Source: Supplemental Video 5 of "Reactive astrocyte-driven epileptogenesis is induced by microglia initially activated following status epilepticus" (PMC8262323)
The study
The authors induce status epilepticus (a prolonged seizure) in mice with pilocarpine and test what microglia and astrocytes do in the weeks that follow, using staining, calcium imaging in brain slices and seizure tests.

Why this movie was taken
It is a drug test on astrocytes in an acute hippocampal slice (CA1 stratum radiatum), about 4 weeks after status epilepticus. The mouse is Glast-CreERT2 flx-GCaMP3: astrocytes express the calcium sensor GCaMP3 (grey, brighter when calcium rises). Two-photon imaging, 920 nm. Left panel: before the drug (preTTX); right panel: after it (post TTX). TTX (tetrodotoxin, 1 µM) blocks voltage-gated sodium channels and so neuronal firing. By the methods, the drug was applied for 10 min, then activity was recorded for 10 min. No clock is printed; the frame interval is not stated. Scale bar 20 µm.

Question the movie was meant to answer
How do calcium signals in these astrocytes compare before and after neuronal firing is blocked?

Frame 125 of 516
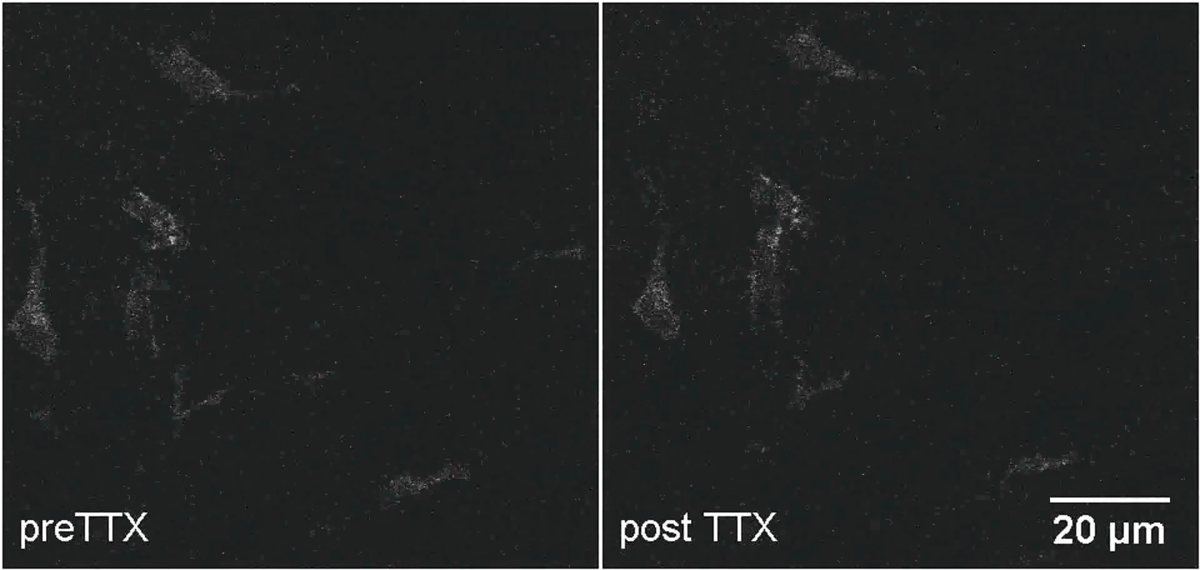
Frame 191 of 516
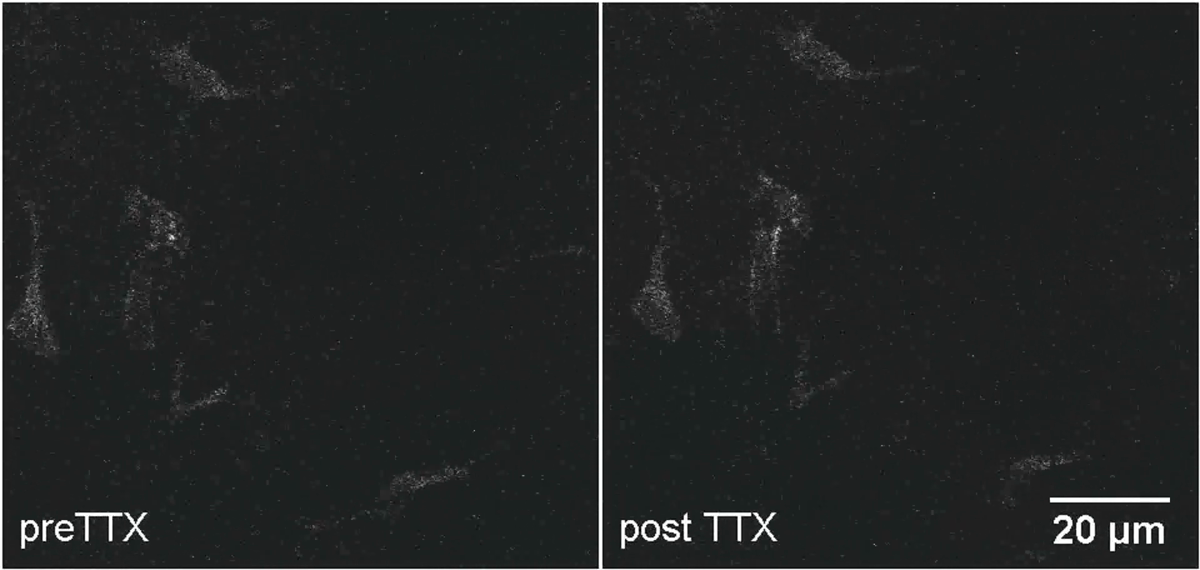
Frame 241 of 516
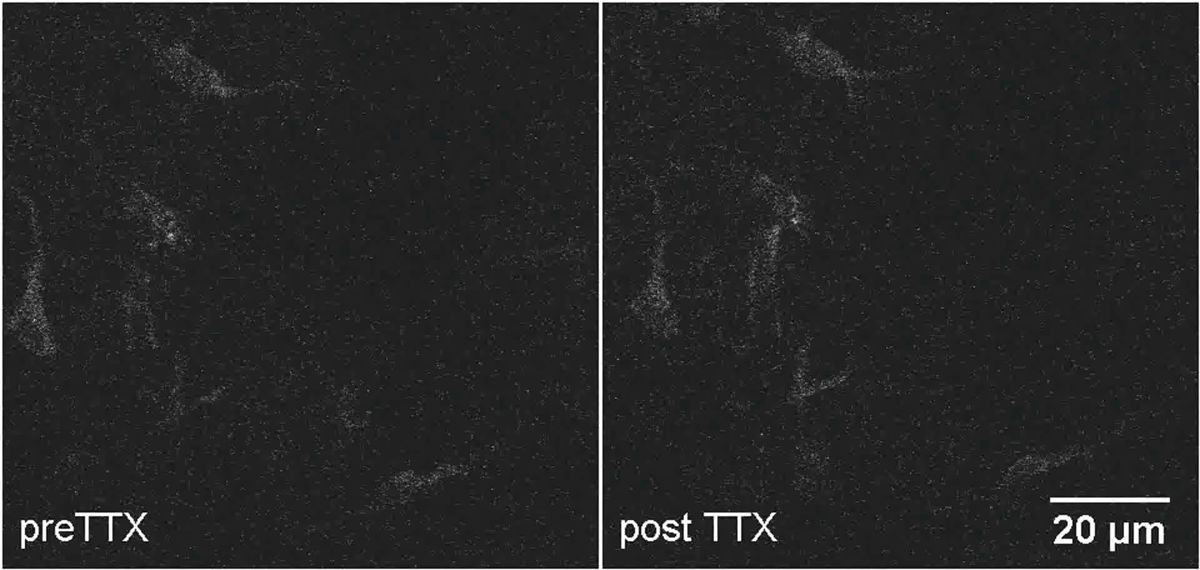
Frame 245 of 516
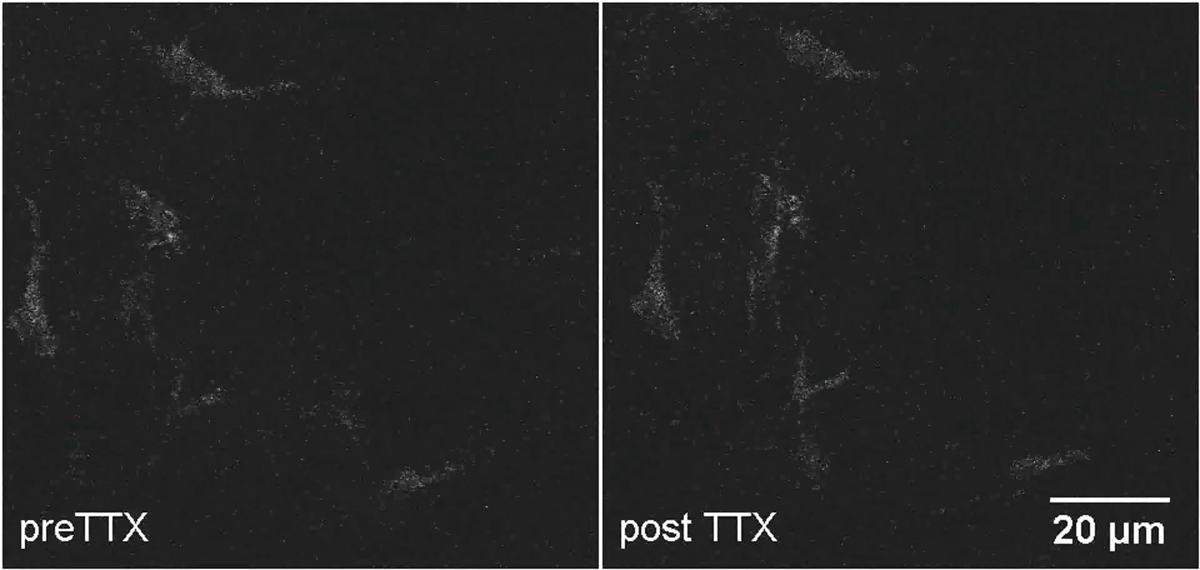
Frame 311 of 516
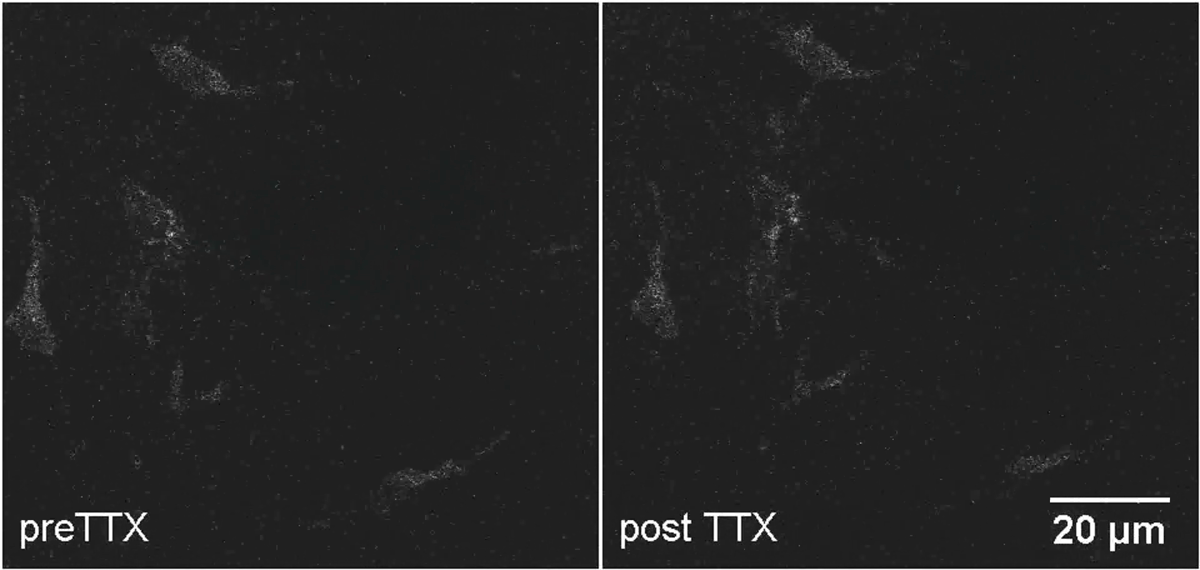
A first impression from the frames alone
The largest whole-cell transient of this cell occurs with neuronal firing blocked. The frames show soma and branches surging after TTX (bright at 221). By the earlier notes the rise is about 4.5 times rest and lasts about 16 frames at half height, against about 3 times and 11 frames before the drug. The left-edge soma (413-422) and lowest cell (about 258-270) also make large rises after TTX. Glial release or spontaneous vesicle release could drive such events, because TTX spares both. Inference: after status epilepticus these cells may have a self-sustaining calcium mode. One event per condition does not show enlargement.

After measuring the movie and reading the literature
Astrocyte calcium surges persist when neurons are silenced
In one brain slice from a mouse that had a prolonged seizure, astrocytes kept making large calcium surges after a neuron-silencing drug; one cell's largest surge came after the drug, but the paper already plots it, and 2 of 7 undrugged cells differed as much between halves of a recording.

Three things could not be tested: a vehicle series, an electrical check that firing stopped, and TTX in control tissue. What follows is therefore about what is seen, not its cause.

Astrocytes show slow calcium surges as internal stores empty. After TTX such surges continue in 3 of 3 measured cell bodies. The reader's event is real. With drift removed and one mask for both panels, the top astrocyte reaches dF/F 3.83 at frame 215 after TTX, 18 frames wide; its largest earlier event reaches 2.09, 11 frames wide. The result holds for four masks and two baselines, nothing saturates, and the left and low cells stay flat meanwhile.

Is the surge larger because of TTX? Largest events are bigger after the drug in 2 of 3 cell bodies and unchanged in the third, 2.38 and 2.39. The top cell's main branch rises about equally, 2.56 and 2.70, so the change is in the soma, where focus could contribute. Over all events the medians go the other way, 2.09 before and 1.10 after, with p=0.51.

I tested how often undrugged post-status cells differ this much from one half of a recording to the other. Two of 7 did; the other 5 varied only 1.1 to 1.46-fold. So the difference is less than typical but not rare, and one pair of recordings cannot separate it from chance. The method does see drug effects: in the CPA movie 26 events in 4 cells fell to 2 in 1 cell. Nor are large events special to post-status tissue: an undrugged control-panel cell reached about 5.

The paper has already covered this. Its text says TTX did not affect amplitude. Figure 2A plots traces matching all three cells in order and shape, tall post-TTX peak included, though timing is not exact; Figures 2D and 2E show no change in 10 cells from 2 mice. CPA, 2-APB and IP3R2 knockout reduce the signals, supporting a store source. Figure 5 and the supplement contain no TTX data.

The wider idea is in print too. The nearest paper opened, PMC6277884, describes TTX-insensitive slow soma events in kindled epileptic rats that need P2Y1 receptors. TTX-independent activity is also reported in healthy stratum radiatum.

What remains is small: more events after TTX in this one slice, 11 against 5, or 5 against 3 if only complete large ones count. Time in the slice could explain that equally well. The 'self-sustaining mode' is untested.

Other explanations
1) TTX truly enlarges soma events (about 8%). For: 2 of 3 somata larger after. Against: low cell unchanged, branch of the top cell nearly unchanged, pooled p=0.51, paper NS. 2) Focal-plane or position change adds to the apparent size (about 20% as contributor, not as the cause of the event). For: panels offset by about 18 by 24 px, pre-TTX panel drifts about 14 px, left cell touches the edge before TTX, soma and branch disagree. Against: rest light in the top cell is lower, not higher, after, while raw peak is higher; low cell unchanged. 3) Time in slice rather than drug (about 15% as contributor): no vehicle series, not excluded. 4) Illumination, saturation or display artefact (under 2%): other somata flat, no saturation. 5) Incomplete TTX block (about 5%): no electrical proof in the passages read; 1 µM is a standard blocking dose (established knowledge).

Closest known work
Nearest: PMC6277884 (opened). Kindled epileptic rat hippocampus; states that slow soma calcium events are TTX-insensitive and shows they need P2Y1 receptors; reports of its 2015 predecessor (not opened) that TTX abolishes them in controls. Same: epileptic hippocampus, long soma events independent of firing. Differs: rat kindling, duration and frequency rather than single-event size. PMC5501536 (opened): healthy mouse stratum radiatum, TTX leaves the proportion of active astrocytes and event frequency unchanged. PMC3893197 (opened): striatal astrocyte events resist TTX and are mainly due to IP3-receptor store release. PMC6028739 (opened): title reports reduced astrocyte calcium activity after status epilepticus in rats; no TTX passage found. PMC8262323 (source, opened): same cells. Left as new: nothing established; only TTX event counts and durations in one slice.

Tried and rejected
My earlier wording, that the difference is no bigger than drug-free scatter, was too strong and is withdrawn: only 2 of 7 undrugged cells matched it between halves. Half-recordings are shorter than the full pre and post recordings, so this is an approximate null. Per-panel masks failed for the Y-shaped and low cells and were replaced by shared masks. In a check the region 'mino1' is flat with a high baseline, probably a printed border, and was ignored; the dim cell 'D27 14' (0.68-3.99) there was not picked up by the stricter mask of a check and is not used. A check ran out of memory part way and was rerun as a check, which leaves out part of the CPA field below row 400 to top-limit at row 480. One post-CPA cell reached 2.36 without a detected event, not followed up. Branch-versus-soma onset (branch 1 frame earlier before, 3 frames later after TTX) rests on two events and a 78 px mask.

